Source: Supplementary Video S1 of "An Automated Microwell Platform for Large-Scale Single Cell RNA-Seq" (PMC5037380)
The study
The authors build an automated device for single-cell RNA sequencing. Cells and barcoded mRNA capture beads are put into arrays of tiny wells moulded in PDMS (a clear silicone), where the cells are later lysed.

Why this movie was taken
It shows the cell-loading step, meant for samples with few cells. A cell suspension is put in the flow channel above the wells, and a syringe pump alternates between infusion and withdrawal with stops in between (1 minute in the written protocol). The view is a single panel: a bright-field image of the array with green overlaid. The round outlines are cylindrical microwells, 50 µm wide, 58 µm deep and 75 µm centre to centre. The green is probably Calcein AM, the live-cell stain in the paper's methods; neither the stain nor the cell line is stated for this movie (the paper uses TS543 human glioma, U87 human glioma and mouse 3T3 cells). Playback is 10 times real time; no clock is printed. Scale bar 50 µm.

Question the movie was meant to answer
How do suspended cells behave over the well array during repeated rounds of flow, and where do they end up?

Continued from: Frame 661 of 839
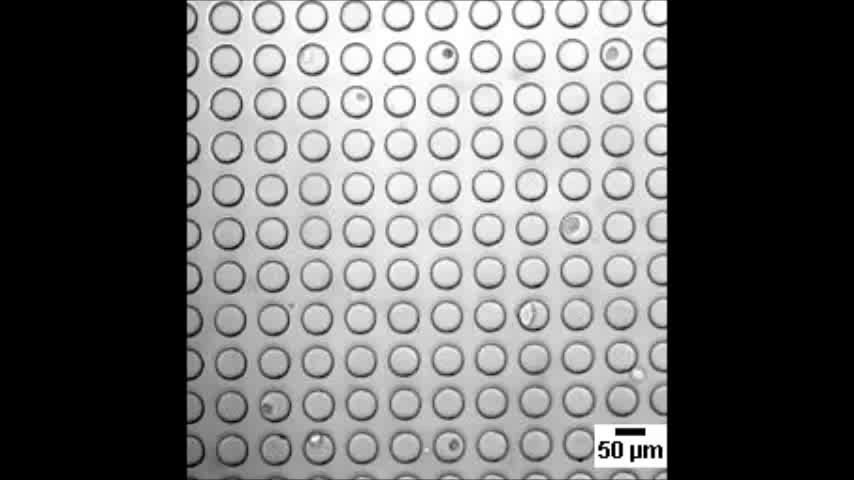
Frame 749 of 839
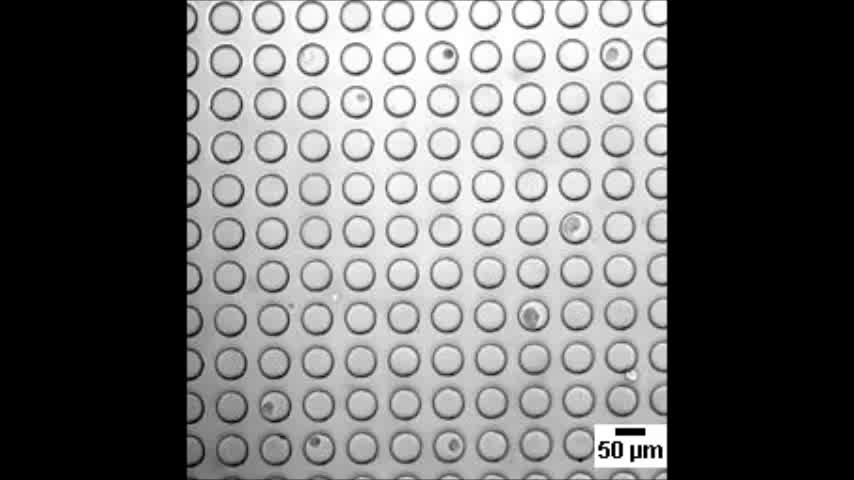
The pause is letting two more probable cells sink, bringing the likely captures to eight, in eight different wells. The eighth-row body and the eleventh-row newcomer lose their bright edges, fade to mottled patches by about frame 705 and are dark by frame 720, the same contrast reversal as before. That supports my view that gravity drew the eighth-row body in. It now looks about 25 by 35 µm, large for a single suspended cell, so a cluster is likely and that well may mix transcriptomes.

The channel is not fully still. The ledge body creeps left by roughly 10 µm to the edge of a ninth-row well, and a small bright particle above the eighth row, first visible by frame 676, drifts left by nearly 30 µm. The earlier captures hold their positions, consistent with shelter from this weak flow. The small particle could be a small cell or debris, probably riding higher in faster fluid. The ledge body remains uncaptured, and none carries label.

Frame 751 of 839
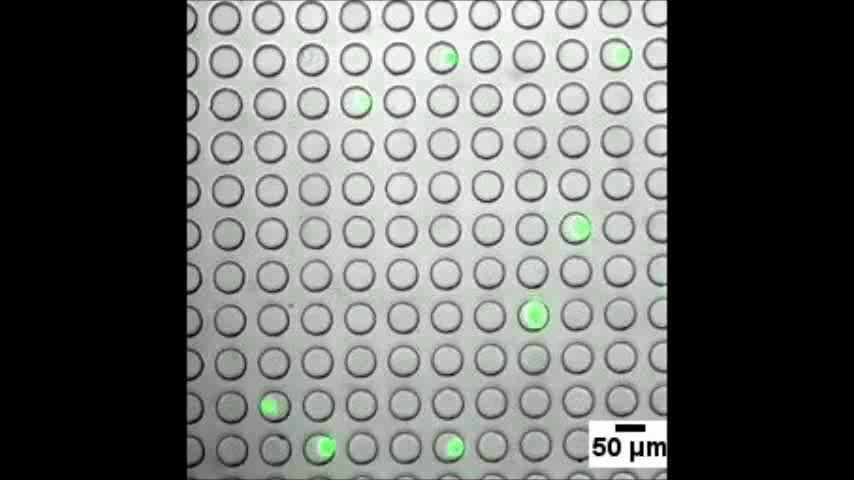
All eight probable captures now prove to be labelled cells still held in their wells, and if the stain is Calcein AM, they are alive with intact membranes. Signal appears in all eight at once, and the scale label also jumps, so this is probably a cut to a fluorescence overlay, not cells taking up dye. My earlier remarks that none carried label were therefore uninformative: fluorescence was probably not being shown.

The time skipped is unknown, but flow probably acted during it. The ledge body and small drifting particle are gone, and several cells sit roughly 10 to 20 µm further right within their wells, although the glow blurs their positions. Exposed bodies were lost while all eight sunken cells stayed, again linking depth to retention.

The original smudge lacks label, favouring debris or a dead cell. The eighth-row signal is broad, compatible with a cluster, but glare prevents counting cells.

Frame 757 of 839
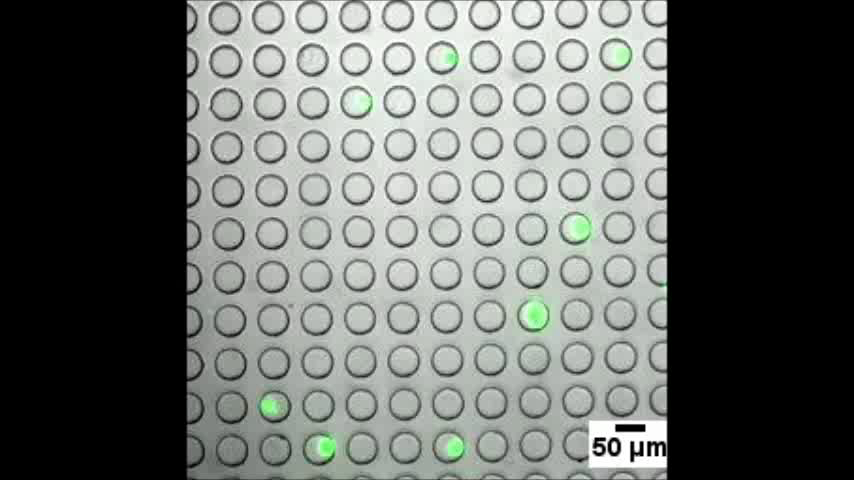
The eight labelled cells appear at rest in their eight wells, with no measurable shift over these six frames. This is not evidence that they are settled in still fluid: successive pictures are identical apart from refreshes of the video, unlike the constantly flickering footage before, so a single still image is probably being held. The overlay therefore records where the cells ended up, not how they behave afterwards. The faint tint that spreads over the whole field comes with one of those refreshes, so it is video encoding and not dye leaking from cells.

A small labelled spot at the lower rim of the seventh-row well, cut off by the right edge of the field, becomes clearer. It was already faintly present when the overlay began, so its clearing is image refinement and not arrival. It could be part of another stained cell or labelled debris; too little is visible to say whether it is captured. The original smudge remains unlabelled.

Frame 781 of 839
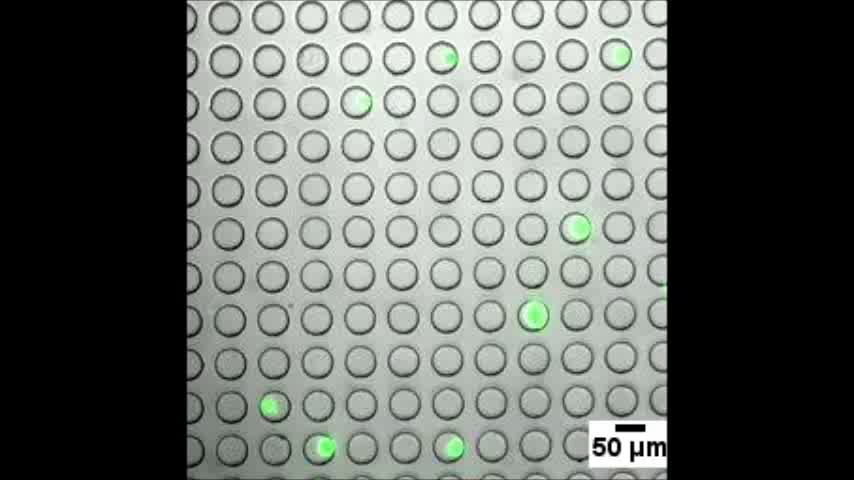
Nothing changes in the system over these 24 frames because the movie is almost certainly holding one still picture: the frames repeat exactly until a single refresh of the video at the end. The unchanging label therefore says nothing about whether cells go on retaining dye or whether the wells go on holding them. What the picture does record is one moment at which eight wells each hold labelled material; if the label is Calcein AM, those cells had intact membranes and active esterases when it was taken.

The resting positions are more informative. Most of the cells lie toward the right side of their wells, whereas the tenth-row cell lies to the left. A simple offset of the fluorescence overlay would shift all of them alike, so the difference is probably real. It may reflect where each cell came to rest after the last circulation inside its well. Weak adhesion of the tenth-row cell to the PDMS is possible, but it had moved freely during earlier strokes. The small labelled spot at the field edge and the unlabelled smudge are unchanged.

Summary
Pump strokes carry suspended cells over the microwells, and pauses let gravity drop them in. Wells shelter sunken cells, while cells on the PDMS or high in a well stay exposed. Times are frame numbers, as no clock is printed. The array was empty until probable cells arrived at frame 43, carried left in two decaying surges (43–49 and from 51). As the current stopped, three of four entered wells by 159, and the fourth was swept off a ledge between 231 and 233. Further strokes and pauses added a third-row cell (dark by 327), a tenth-row body (402) and a sixth-row body (529–585), while a cell perched in a top-row well vanished between 421 and 423. Cells seen in these strokes drifted left. The last stroke ran right (627–631) and added eighth- and eleventh-row bodies, dark by 720. Strokes recur about every 190 frames, which would fit the protocol's one-minute stop if playback is near 30 frames per second. They nudged captured bodies within their wells, but none was seen to leave. From 751 the movie cuts to what is almost certainly one held fluorescence overlay, in which all eight wells hold label, consistent with live cells if it is Calcein AM. No fluorescence was displayed before.

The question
Partly to clearly. Cells drift across wells and ledges during flow, slow during pauses and sink if over a mouth. Exposed cells are swept away, whereas sunken ones are retained (frames 55–159, 231–259, 310–425, 625–661 and 749–751). Repeated rounds raised the wells holding probable captures from zero to eight, and all eight were labelled at the end. The movie does not show a ledge cell being rescued by a later stroke: the exposed cells left view. It also cannot give overall loading efficiency, because one field shows neither total input nor outflow, or prove single occupancy. Depth was inferred from focus, an unknown time was cut before 751, and the held image adds nothing about later retention.

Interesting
First, bodies that paused in view entered wells more often than well area predicts: about 8 of 11, against roughly 35%. Slow creep during pauses may carry low cells to a rim, where they tip in. Confidence is low, given few cells and visual selection. Tracking hundreds of cells with and without creep would test it.

Second, settled cells move against the stream. They shifted right by up to about 10 µm when newcomers ran left (231–247, 423–433) and left by up to 10 µm when newcomers ran right (625–631), while the still shallow tenth-row cell moved about 20 µm with the stream at 423–425. Each well probably contains a stroke-driven eddy whose floor runs backward, making depth decisive for retention. Confidence is fairly high for circulation and moderate for its layout, since depth is inferred. Tracer beads imaged at several depths, over a range of flow rates, would test this.

Third, the sixth- and eighth-row bodies are broad; the eighth-row one measured about 30 by 37 µm including blur and had an extensive signal. They may be clusters, which would mix transcriptomes, or large cells. Confidence in a cluster is moderate for the eighth-row body, low for the sixth-row. Nuclear staining with confocal imaging, or loading a mix of human and mouse cells, would distinguish them.

